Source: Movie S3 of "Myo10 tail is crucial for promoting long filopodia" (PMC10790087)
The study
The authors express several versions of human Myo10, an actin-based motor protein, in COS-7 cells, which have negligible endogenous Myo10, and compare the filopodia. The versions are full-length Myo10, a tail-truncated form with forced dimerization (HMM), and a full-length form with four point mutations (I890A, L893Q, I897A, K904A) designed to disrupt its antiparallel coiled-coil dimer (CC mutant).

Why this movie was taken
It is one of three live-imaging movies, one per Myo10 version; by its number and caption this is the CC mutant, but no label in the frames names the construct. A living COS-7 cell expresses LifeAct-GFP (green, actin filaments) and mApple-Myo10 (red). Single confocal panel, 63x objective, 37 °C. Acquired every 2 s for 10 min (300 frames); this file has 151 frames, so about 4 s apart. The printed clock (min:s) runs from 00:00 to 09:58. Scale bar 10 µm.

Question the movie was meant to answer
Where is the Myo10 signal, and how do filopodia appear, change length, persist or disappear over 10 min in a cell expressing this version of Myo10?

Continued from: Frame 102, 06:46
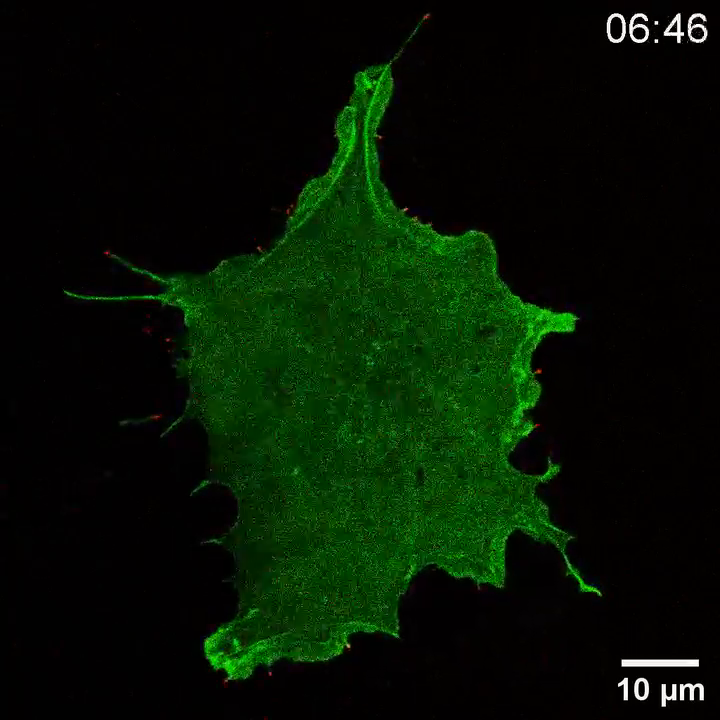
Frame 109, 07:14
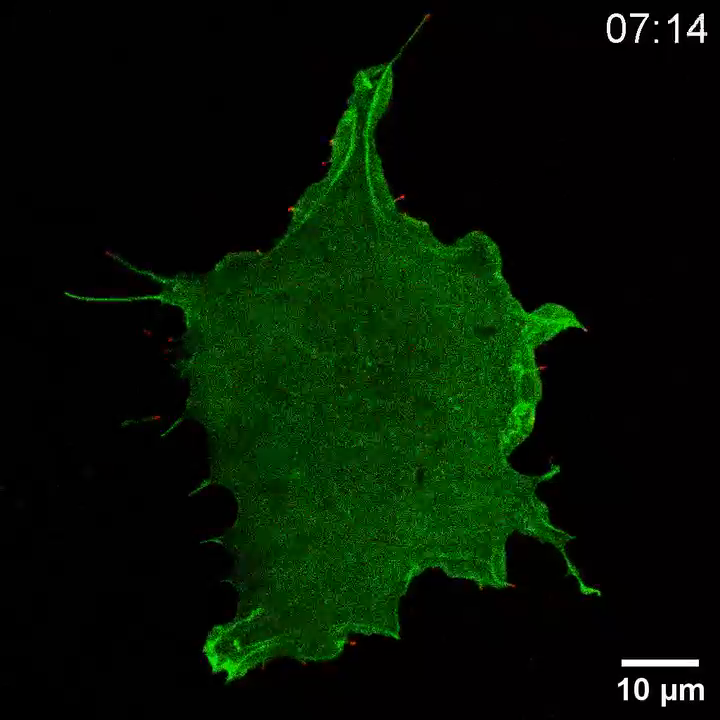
Lamellipodial remodelling keeps deciding which Myo10-capped filopodia survive, while initiation shifts to fresh stretches of the neck. On its upper right flank, the cap that had been slipping inward reaches the margin and disappears by 06:58, ending that retrograde-flow-like retreat without rescue. Lower down, where neck meets shoulder, a bright cap stands about 1 µm out on a thin stalk by 07:06 and holds its length to 07:14; it is either new or a faint earlier stub re-extended. The neighbouring shoulder caps dim or merge into the edge.

On the left flank, the lower pair resolves into one brighter cap by 07:06, suggesting fusion, though loss of one would look similar. New caps appear higher up.

The right-hand LifeAct finger fans into a pointed lobe after 06:58 and gains Myo10 at its point, again where bundles probably converge. Below it, one cap still protrudes, but the next is lost as the margin fills its notch. The left protrusions remain static.

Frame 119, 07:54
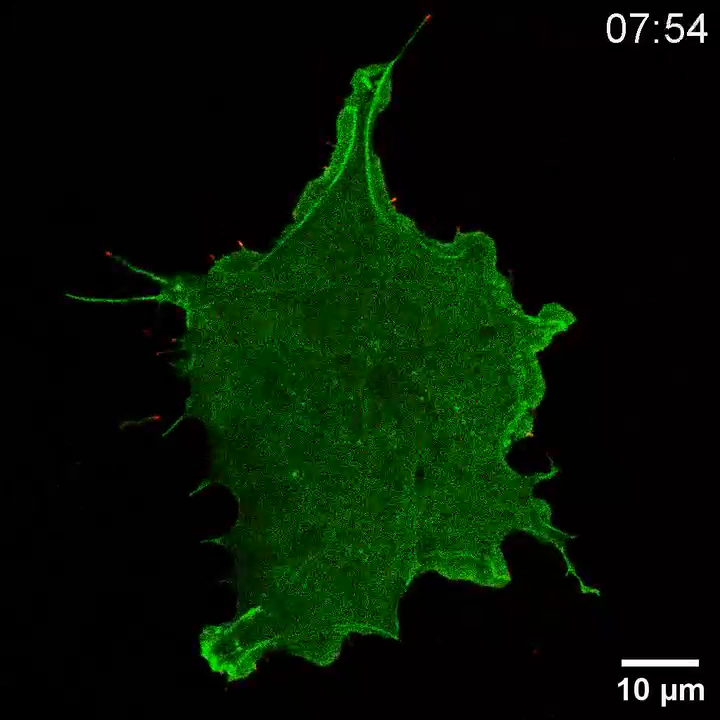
Initiation of Myo10-capped filopodia moves to the left shoulder while older sites fail. Two caps appear there by 07:38 and still stand on stubs of about 1 µm at 07:54. A fainter cap rises beside the upper right corner from about 07:46, and another marks the right edge above the lower notch from about 07:26.

At the lower right notch, the lobe that once carried Myo10 at its corner has thinned to an actin fibre. From about 07:34 a thin curved process lengthens from its end, reaching about 2.5 µm with only faint Myo10. Neither flow nor an advancing edge overtakes it, probably because the surrounding lamellipodium has withdrawn.

Where the neck's right flank meets the shoulder, a second cap appears beside the bright one by 07:22. Both are still present at 07:54, the second dimmer, and the bright one is about 1 µm closer to the cell than at 07:14. That is roughly 25 nm/s, slower than earlier retreats, so tip assembly may be partly offsetting retrograde flow.

The right-edge cap reaches the margin by 07:34 and is gone by 07:54, while the pointed lobe loses its Myo10, blunts and draws back about 1.5 µm. The left flank's caps sink into the margin, and the bottom edge loses its clearest ones. Again, starting mostly outpaces sustaining.

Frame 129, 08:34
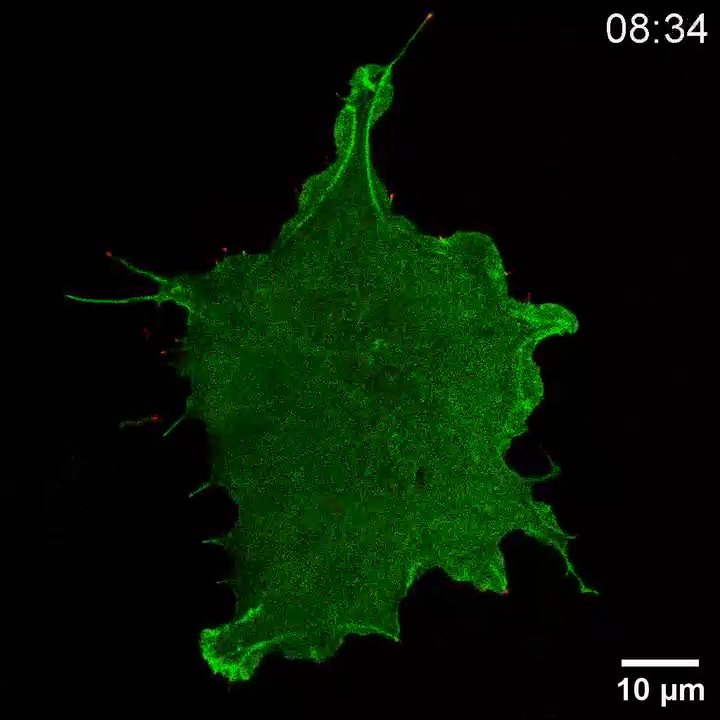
Most surviving Myo10-capped filopodia now hold or shorten, but the thin curved process at the lower right notch keeps growing. Its tip advances about 1.3 µm in 40 s (roughly 30 nm/s) to nearly 4 µm, the longest extension so far on the cell's right side, with only faint Myo10. Length here does not depend on a bright cap.

Where the neck's right flank meets the shoulder, the dimmer of two caps is lost by 08:10 and the other ends its slow retreat: apart from a brief outward shift near 08:14, it stays within about 0.5 µm of its earlier position on a short stalk, so tip assembly and rearward flow are probably near balance.

On the left shoulder, one cap slips inward about 1.2 µm in 40 s (30 nm/s) and loses about half its Myo10, yet a LifeAct stub remains; new caps nearby bring the group to three. On the right shoulder, the stub beside the upper right corner loses its cap near 08:14; a brighter cap lies against the margin 2 µm closer to the neck by 08:18, then dims. Tilting of one filopodium or replacement by another would both fit.

The right-edge cap is lost by 08:22. New caps appear above the right-hand lobe, along the neck's left flank and at the bottom lobe's pointed corner, so initiation continues.

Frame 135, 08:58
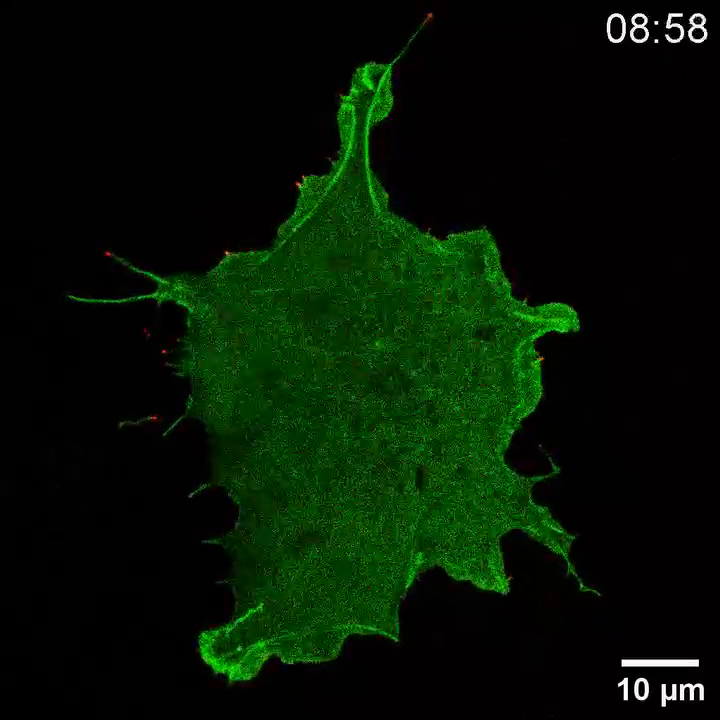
Filopodium initiation returns to the neck's left flank, where the advancing lobe had earlier absorbed several filopodia. Two Myo10 caps appear there by 08:38 and brighten by 08:42, but do not extend. Both drift inward about 0.5 µm by 08:58 (roughly 30 nm/s) until they sit almost on the margin, still carrying Myo10. Motor loading is therefore quick here; probably retrograde flow, helped by the filling edge, again outpaces tip assembly.

On the neck's right flank, the apparent balance ends. The cap dims from 08:42 while slipping inward about 0.5 µm, close to 30 nm/s, until it lies flush with the margin and is lost by 08:58, so retreat resumes with perhaps some help from the filling edge. Below the right-hand lobe burial dominates instead: a cap formed at 08:38 holds position and the actin margin reaches it by 08:58.

The left shoulder drops from three caps to one at the edge, and the bright right-shoulder cap sinks into actin and fades. The long curved process at the lower right notch holds its length. The static left protrusions remain unchanged.

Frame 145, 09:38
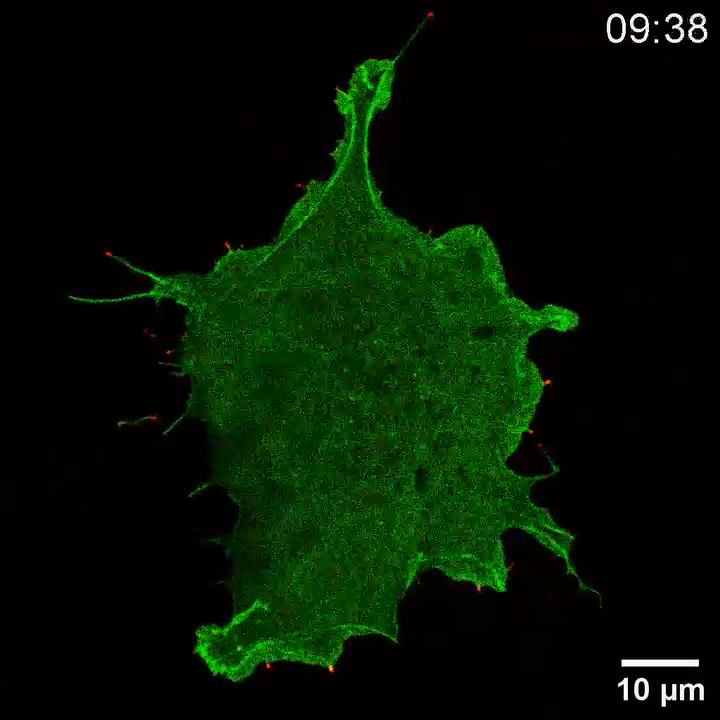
Retreating lamellipodium now rescues one Myo10-capped filopodium that seemed close to burial. On the neck's left flank, a cap almost on the margin at 08:58 barely moves while the edge behind it draws back; it stands clear by 09:18 and is over 1 µm out at 09:38. This is exposure, not growth, and the still tip suggests an adhered filopodium or assembly balancing retrograde flow. Its partner cap is lost.

The left shoulder differs: a cap stands over 1 µm beyond the earlier edge site by 09:10 while the margin changes little, so this filopodium probably elongates, and within about 8 s. It then holds, slipping back slightly, with no further lengthening.

The long curved process at the lower right notch keeps its length and gains a clear Myo10 tip by 09:30, so the motor can load a bundle well after it has grown.

On the right edge, the older cap merges with the actin margin and fades by 09:18. Two new caps appear lower down by 09:26; the upper brightens but settles closer to the edge. A bottom-edge cap visible from 09:10 also persists without lengthening, and others join nearby. Myo10 loading and initiation therefore remain brisk, while most extension stalls early.

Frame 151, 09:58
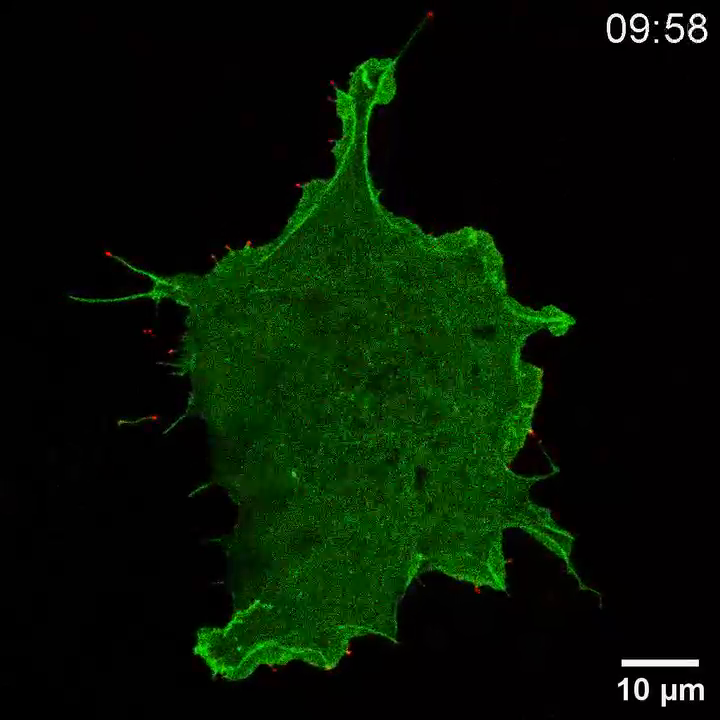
Myo10-capped filopodia keep starting to the end of the movie, and almost all still stall within 1-2 µm. On the left shoulder one capped stub becomes three by about 09:46. On the upper neck's left flank, two caps stand about 1 µm out by 09:58, where one sat nearer the edge at 09:38.

Older filopodia are lost to burial. On the right edge, the upper cap meets the actin margin by about 09:46 and fades, while the lower one persists without lengthening. A bottom-edge cap likewise merges with actin as another appears beside it. The rescue on the neck's left flank was temporary: the cap barely moves while the lamellipodium returns almost to it.

Three processes are exceptions by 09:58. The curved one at the lower right notch is over 4 µm long, the thin one at the top of the neck ends about 2 µm farther out than at 00:00, and several left-margin spikes still stand, some with Myo10 at their ends. Each lies where the lamellipodium is quiet or withdrawn.

Across ten minutes, this Myo10 version reaches tips readily and filopodia initiate often, but sustained extension is rare. Weak bundling by a poorly dimerized motor would fit, but this movie alone cannot show that. The longest left protrusion has also swung about 3 µm at its tip while slowly straightening, so it is not fixed along its length.

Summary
Myo10 walks toward actin barbed ends, so it collects at filopodium tips; a filopodium lengthens only when tip assembly outruns rearward flow and the advancing edge. About twenty Myo10 puncta dot the margin at 00:00, mostly on stubs of about 1 µm. Initiation continues throughout, including a burst on the neck's left flank (04:18-04:34). Some stubs elongate first, at roughly 40-100 nm/s (00:06-00:22; 03:14-03:34), and in one shaft Myo10 appears to run outward at a motor-like 230 nm/s (05:10-05:18).

Most filopodia then fail. The lamellipodium buries nearly stationary caps (01:18-01:42), caps slip inward at roughly 25-50 nm/s still carrying Myo10 (03:02-03:10, 06:22-06:46), probably by retrograde flow, or shafts fold sideways onto the edge or a neighbour (03:10-03:18, 03:54-04:02). Edge retreat can re-expose a stub (08:58-09:38) without growth.

Exceptions grow where the lamellipodium is quiet or withdrawn. A left-margin filopodium extends about 2 µm to nearly 3 µm (03:06-04:02) and lasts minutes; a curved process at the lower right notch grows from about 07:34 and exceeds 4 µm by 09:58; the process at the top of the neck gains tip Myo10 by 05:22 and ends about 2 µm farther out. Meanwhile the lower-left corner builds actin-rich ruffles with almost no Myo10 caps, and the lower-right lobes thin into fibres.

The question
The movie answers this clearly for location, partly for dynamics. Myo10 concentrates at filopodium tips and edge puncta, with no comparable cell-body accumulation (00:00, 03:10, 09:58). Filopodia appear repeatedly, occasionally elongate, usually stall within 1-2 µm, and disappear by burial, retraction or cap loss. Caps that could be followed for at least about 20 s lasted a median of about 40 s, and the longest about 140 s. A few long protrusions persist for ten minutes, some without detectable Myo10, though these may be retraction fibres.

The 4 s spacing follows many tips, but merging, fading and crowded replacements prevent exact lifetimes. In the companion movies of full-length and HMM Myo10, many filopodia are several micrometres long: about 16% and 28% of Myo10 puncta there lie more than 2 µm beyond the edge, against under 1% along the active margins here. That fits a deficit in extension, but it compares one cell each, and expression level, cell shape and lamellipodial activity differ, so it does not show that disrupted dimerization is the cause.

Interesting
First, an apparently detached fibre beyond the left margin keeps Myo10 at its cell-facing end from 00:00 to 09:58, and some appears at its outer end late on. It could contain stable actin with reversed or mixed polarity, or connect through an undetected strand. The persistence is certain; the detachment is not. Correlative electron microscopy with filament-polarity decoration and photobleaching of Myo10 would test this.

Second, the top process loses its bead-like swellings, one rich in Myo10, as actin-rich cytoplasm fills the neck (00:00-05:34), and its tip gains Myo10 while moving outward about 4 nm/s on average. A retraction fibre may have become a growing filopodium, though straightening or tilting could mimic growth; the longest left protrusion does straighten, its tip swinging about 3 µm without clear Myo10. I am moderately confident. Marked actin and three-dimensional imaging would distinguish these.

Third, Myo10 puncta several micrometres off the left margin have little or no visible LifeAct stalk (04:46 onward; 05:50, 09:58). They could cap very thin filopodia or be membrane remnants. Confidence in either is low; a membrane dye with super-resolution actin imaging would tell.

